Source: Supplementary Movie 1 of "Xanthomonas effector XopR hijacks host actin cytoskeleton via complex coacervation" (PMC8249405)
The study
The authors work on XopR, a protein that the plant-pathogenic bacterium Xanthomonas campestris pv. campestris injects into host cells through its type III secretion system. XopR is positively charged and has a long intrinsically disordered region. They study its physical behaviour in solution and on membranes, and its effect on actin in Arabidopsis.

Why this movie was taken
It is part of the test-tube description of XopR alone. There are no cells, actin or membranes. Recombinant XopR at 10 µM is in low-salt buffer (20 mM HEPES, 50 mM NaCl, pH 8). Imaging is time-lapse DIC, so there is no fluorescent marker; the grey relief comes from optical differences between objects and the surrounding solution. The supplement calls the objects XopR droplets. Single panel, with a printed clock from 00:00:00 to 00:53:10 (about 53 min), about 10 s per distinct frame; many frames in the file appear to be duplicates. Red scale bar 10 µm.

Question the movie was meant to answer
How do XopR droplets behave over time in low-salt buffer, and do their shape, size, number or position change or stay the same?

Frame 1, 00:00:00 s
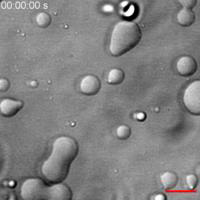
XopR, with no other protein present, has separated from the buffer into a dense, protein-rich phase, seen in DIC because it refracts light differently from the dilute solution around it. Disordered chains like XopR's can condense by forming many weak, short-lived contacts. In 50 mM NaCl few ions screen charge, so attraction between XopR's positive residues and its acidic or aromatic ones probably helps, although its net positive charge should also cause some repulsion. XopR presumably keeps exchanging between the two phases, which a label-free image cannot show.

Condensation began before the clock: droplets range from under 1 µm to about 11 µm. Many are round, as expected when surface tension minimises the area of a liquid. Others are not: a dumbbell about 15 µm long has a broad, smooth waist, a second pair at the lower edge is joined by a neck, and several bodies are tapered. The dumbbells look like droplets caught partway through fusion, while the tapered shapes could also come from sticking to the glass.

The time course tests the material state. A fluid should round up, at a speed set by surface tension against viscosity; a gelled or pinned droplet would keep its shape. Growth could come from fusion, settling from above, or XopR moving from small droplets to large ones.

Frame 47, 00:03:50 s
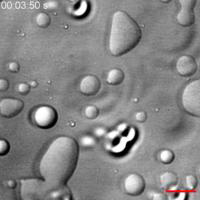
XopR droplets are behaving as a viscous liquid that settles, merges and spreads on a surface that holds their edges. The dumbbell keeps its waist unchanged for 40 s, so it was resting or very slow, not visibly rounding up. A droplet that descends over it then lands at 0:50, and only after this does the waist fill, by about 1:50. Added protein, rather than relaxation of the old shape alone, therefore reshaped it. By 1:40 a neck joins it to the pair below, and the bridge widens until the bodies are continuous. Surface tension presumably drives this.

The tapered body at the top shows what resists it: the droplet above it joins as a knob by 30 s, the notch fills by 1:20, yet the resulting triangle barely changes afterwards. Its fixed corners suggest an edge pinned to the glass; gelation is less likely while fusion continues.

New droplets arrive from solution, blurred and then sharp. Some then lose contrast, probably by flattening as they wet the glass. Settled droplets that meet no neighbour hardly change size, so growth here comes mainly from settling and fusion rather than ripening.

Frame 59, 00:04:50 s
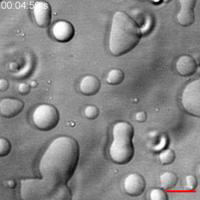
XopR droplets landing from solution are still fluid enough to merge within tens of seconds. Two droplets, about 6-8 µm across, descend side by side and stay distinct until 4:10. A narrow neck joins them at 4:20, is much wider by 4:30, and leaves only a shallow waist by 4:50. This fast-then-slower course fits surface tension, since the sharply curved neck pulls hardest at first. Viscosity and probably drag on the glass resist it, and the pair's falling contrast suggests that it is spreading as it fuses.

Spreading also occurs without fusion: the newly landed round droplet to the left widens from about 7 to 8.5 µm within the minute as its contrast fades, so a wider outline need not mean more protein.

Near the top left, a newcomer merges with an already settled droplet, so contact with the surface has not solidified that one. The triangle and the notched body at lower left barely change, which favours pinned edges over general gelation. The blurred droplet at the triangle's edge may only overlap it so far.

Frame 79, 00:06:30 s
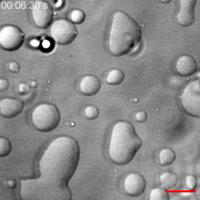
XopR's dense phase still flows and wets the glass, but defects on the surface now visibly decide where it stops. The fused pair loses its waist while a newcomer lands against its flank: separate at 5:00, a knob at 5:20, a merged bump by 5:40. The bump then slows and sharpens into a corner that persists at 6:30, suggesting that part of the new contact line is pinned.

The round droplet at upper left widens by about a quarter, from 7 to nearly 9 µm, as its contrast falls, without a visible fusion, consistent with flattening. Its edge draws out a small point. A large droplet landing at far left forms a similar nub where it reaches specks seen earlier on the glass, which supports pinning over general gelation.

The blurred droplet at the triangle's edge did only overlap it: it probably drifted across and landed beyond. Passing above a settled droplet therefore does not ensure fusion; they must touch. Most isolated droplets keep their size.

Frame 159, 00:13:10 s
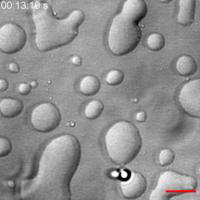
XopR is still condensed and fluid at 13 min, and droplets landing from solution are bridging settled ones into larger connected bodies. At upper left, the high-contrast newcomer joins the round droplet and its small neighbour by 7:40, and the oval above is connected by 8:40. The deep waists fill by about 11:00; the branched outline then changes little, probably because wetting and pinned edges hold it against surface tension. Two droplets landing in turn link the lower-right group into one angular body by 12:00.

The triangle takes up protein too. Its edges round slowly with no landing in sight, then a large droplet settles on its apex at 12:00, a neck forms by 12:30, and by 13:10 they are one body with two lobes.

The central body refines the pinning idea. After a droplet lands on its flank just after 8:40, it broadens, and its corner blunts by 13:10 while that edge stays in place. Added protein probably pushed out the edges beside a fixed point, so the earlier corner was a temporary balance, not a set shape.

Isolated droplets, even small ones, barely change size, so fusion and settling still outweigh ripening. The droplet landing beside the triangle stays separate.

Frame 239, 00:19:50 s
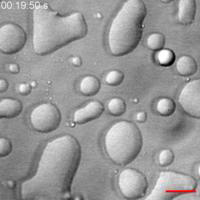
XopR is still liquid at about 20 min, and a settled body takes in two landing droplets in turn and spreads them through itself. A blurred droplet over the upper-left branched body at 14:20 comes down on its lower corner by 14:50; at 15:00 the corner bulges in strong relief, which flattens by 16:30 while the edge stays displaced outward. A second droplet descends beside the right arm at 15:50 and is part of it by 16:20, as a knob that smooths into a broad end by 17:40. The arm swelled because it was fed directly, so flow from the corner need not be invoked. The body's earlier stable outline was a temporary balance, not a solid shape.

Pinning still shapes the flow. The two-lobed body fills its waist, yet keeps a dent beside the speck on its right edge, and the branched body's notch shallows but stays kinked at its speck. The central oval gains a second lobe by 18:40, blunt where it meets specks, and the neck then widens slowly.

Newcomers beside it and near the large right-hand body remain separate. Isolated small droplets keep their size, so ripening remains negligible.

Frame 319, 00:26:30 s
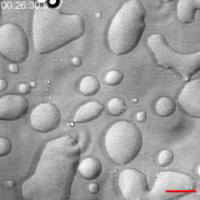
XopR remains liquid at 26 min, and landing droplets keep joining settled neighbours, while wetting and pinned edges keep the products from rounding up. At upper right, the high-contrast newcomer flattens within about a minute, then a neck joins it to the smaller droplet by 21:20. Its link to the other side follows a further droplet, which lands on that neighbour at 22:20. The lobes smooth into a concave, branched body by 25:20. Its point near the large right-hand droplet appears when a small droplet settles on a speck there at 24:20 and fuses within about 10 s. The lower-right pair likewise joins by 24:20 and its sharp notch rounds afterwards, probably because surface tension acts hardest where curvature is greatest.

The central two-lobed body refines the same balance: its waist disappears, yet its tips stay at the specks, leaving a lemon shape. The upper-left round droplet is stretched by a droplet landing at 22:20, then relaxes to a smooth oval by 24:50; the left-edge oval takes one in at 23:10 and smooths within a minute.

The upper-left oval now abuts a small droplet, and a newcomer rests against the lower-left body, without evident fusion for about two minutes; a thin film of buffer may separate them. Isolated droplets still keep their size.

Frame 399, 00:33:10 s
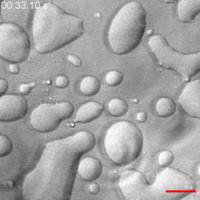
XopR remains liquid at 33 min, and pinned edges now visibly let go. The branched upper-left body takes in a droplet beside its notch at 26:40; the knob spreads within about a minute, and the notch then opens steadily as the upper corner of its right arm retreats, leaving a nearly straight edge by 33:10. The new protein probably unsettled the balance, after which the contact line slipped and surface tension pulled the edge taut. The large upper oval also advances past its right-hand speck and loses the dent by about 29:00, so pinning there was strong but not permanent.

Droplets still arrive: a blurred group drifts over the centre at 29:50, and by 31:00 newcomers join the round droplet and the corner of the lower-left body. Both necks widen quickly, then slowly, leaving a pear and a rounded lobe. The lower-right body gains a peak and its notch shallows, probably after another landing. A small droplet settles beside the upper oval at 32:00 and stays separate.

Two small pairs at left fuse by about 31:00. One had sat side by side for most of the movie, and no droplet is seen to land on it, so neighbours can merge unaided after a long wait. Both stay elongated, which favours local pinning, though stiffening is not excluded. Two touching neighbours noted earlier remain separate, and isolated droplets keep their size.

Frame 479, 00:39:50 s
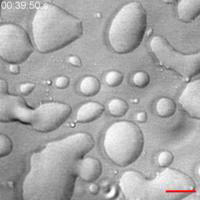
XopR is still liquid at nearly 40 min, and neighbours that had sat side by side are now joining, with and without help. The lower-left body and the round droplet beside it had been edge to edge for about ten minutes; their gap closes between about 36:50 and 37:30, and a bridge is clear by 38:10. Small droplets drift over the gap around this time, but none is seen to stay in it, so the buffer film between them probably drained or broke by itself. By contrast, a thick droplet lands between the left-edge oval and the pear-shaped body at 39:40 and links them by 39:50. The bridge's strong relief shows that it has not yet flattened.

Older shapes keep relaxing: the pear loses its waist by about 36:30, and the branched upper-left body's notch straightens, though its blunt end persists. The two small left-hand pairs also shorten into teardrops, which weakens the stiffening explanation and favours slow release from pinning.

Where a droplet lands on the lower-left body's flank at 37:40, the edge bulges out by 37:50 and stays ragged, probably caught on the glass. Isolated droplets keep their size.

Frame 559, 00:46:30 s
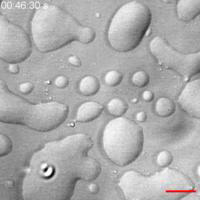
XopR is still liquid and arriving from solution at 46 min, and settled bodies keep absorbing the newcomers. The thick bridge at left loses its relief by 41:00, supporting a recently landed droplet that then spread, and the joined body's pointed end starts to blunt. A second droplet lands there at 44:10 and flattens within a minute. The large upper oval takes in a thick droplet at 44:20 and smooths as fast, so fresh protein has not become sluggish.

The upper-left body's blunt end was not fixed either: a droplet settling against it at 43:00 is joined by 43:40, the corners vanish, and the sharp notches of the neck round and fill slowly. The bridge at lower left likewise broadens slowly over seven minutes, probably because contact-line drag and flattening weaken surface tension's pull.

One left-hand teardrop loses its tail, again favouring release from pinning over stiffening. The large central body receives a droplet on its upper part at 41:40. The relief spreads through it by about 42:20, and the body becomes taller and pointed toward its upper neighbour. A small newcomer remains separate, and isolated droplets keep their size.

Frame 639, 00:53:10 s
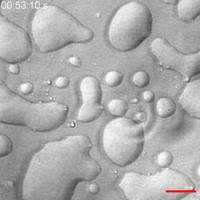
XopR is still liquid at the end of the movie, and a landing droplet again joins two neighbours that had stayed apart. One high-contrast droplet descends between the central round droplet and the lemon-shaped body at 51:00. It has merged with the round droplet by 51:10 and with the lemon by 51:30, leaving a dumbbell whose lower neck widens a little by 53:10. The lemon's right tip stays at its speck, so surface tension reshapes the body around a pinned point.

The upper-left body's neck keeps filling until knob and body form a smooth taper. The lower-left body's notch also shallows, and both left-hand teardrops shorten, consistent with slow slip of contact lines rather than solidification. The large upper oval takes in the small droplet that had sat between it and its neighbour: they touch by 47:50, merge over the next two minutes, and leave a corner where that droplet had been.

Ripples crossing settled bodies are out-of-focus droplets above, not deformation. Isolated droplets keep their size and place; across 53 min, change came mainly from landing, fusion and wetting, with negligible ripening.

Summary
XopR alone, at 10 µM in 50 mM NaCl, separates into a dense, protein-rich phase that behaves as a viscous liquid and wets the glass. Many weak contacts made by its disordered chain, some of them electrostatic, probably hold this phase together. Droplets were already present at 00:00, and others kept landing from solution until at least 51:00. These landings drove most change: the first dumbbell, for example, stayed still until a droplet landed on it at 0:50. Surface tension drove fusion: a neck formed at 4:20 and was a shallow waist by 4:50. Contact with the glass opposed it, because edges caught on specks and flattened bodies relaxed over minutes, leaving the branched shapes seen at 19:50. Those shapes were not solid. Added protein pushed their edges outward, the upper-left notch opened between 26:50 and 33:10 after a droplet landed beside it, and teardrops shortened by 53:10. Landing droplets often bridged settled neighbours, at 39:50 and 51:30 for example, but some neighbours merged unaided. Settled XopR therefore became larger bodies in places and covered more glass, while isolated droplets hardly changed.

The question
The movie answers this clearly for visible behaviour, and only partly for material state. XopR droplets persist for 53 min but are not static. Settled bodies covered about a fifth of the surface near 3 min and about two-fifths near 25 min, and became larger and more irregular. Fusion is clearest from 4:10 to 4:50, bridging at 39:50 and 51:10-51:30. Number does not change in one direction, because landing adds droplets and fusion removes them. Settled droplets keep their place. New ones widen for minutes as they flatten, but then those without contacts keep their size: the central round droplet stays at about 6.5 µm from 00:00 until its fusion at 51:10. Fusion shows fluidity, but the movie cannot measure viscosity, molecular exchange or the effect of salt, since no other condition is shown.

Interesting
First, XopR droplets can sit edge to edge for minutes without fusing, then join with no droplet seen to land between them, as the small left pair did near 30:30 and the lower-left pair near 37:30. A buffer film, pinned edges or repulsion between positively charged surfaces could keep them apart. The delay is clear, its cause uncertain. Varying salt and passivating the glass would separate these.

Second, XopR spreads on glass and its edges stick, then slip. Glass is negatively charged at pH 8, so attraction to it is plausible; membranes might be wetted similarly, but that is a guess. Contact angles on neutral, positive and negative coatings or lipid bilayers would test it.

Third, small isolated droplets survive beside large ones at constant size, so ripening is negligible here. Slow exchange, little dissolved XopR or low surface tension could explain this; the last was proposed for another protein, PopZ, whose condensates also seem not to ripen (PMC12291466). Some late necks relaxed slowly, but a thick droplet still smoothed into the upper oval within a minute at 44:20, so pinning and flattening explain the slow ones better than ageing. FRAP of labelled XopR and controlled fusion of suspended droplets at different ages would test both.

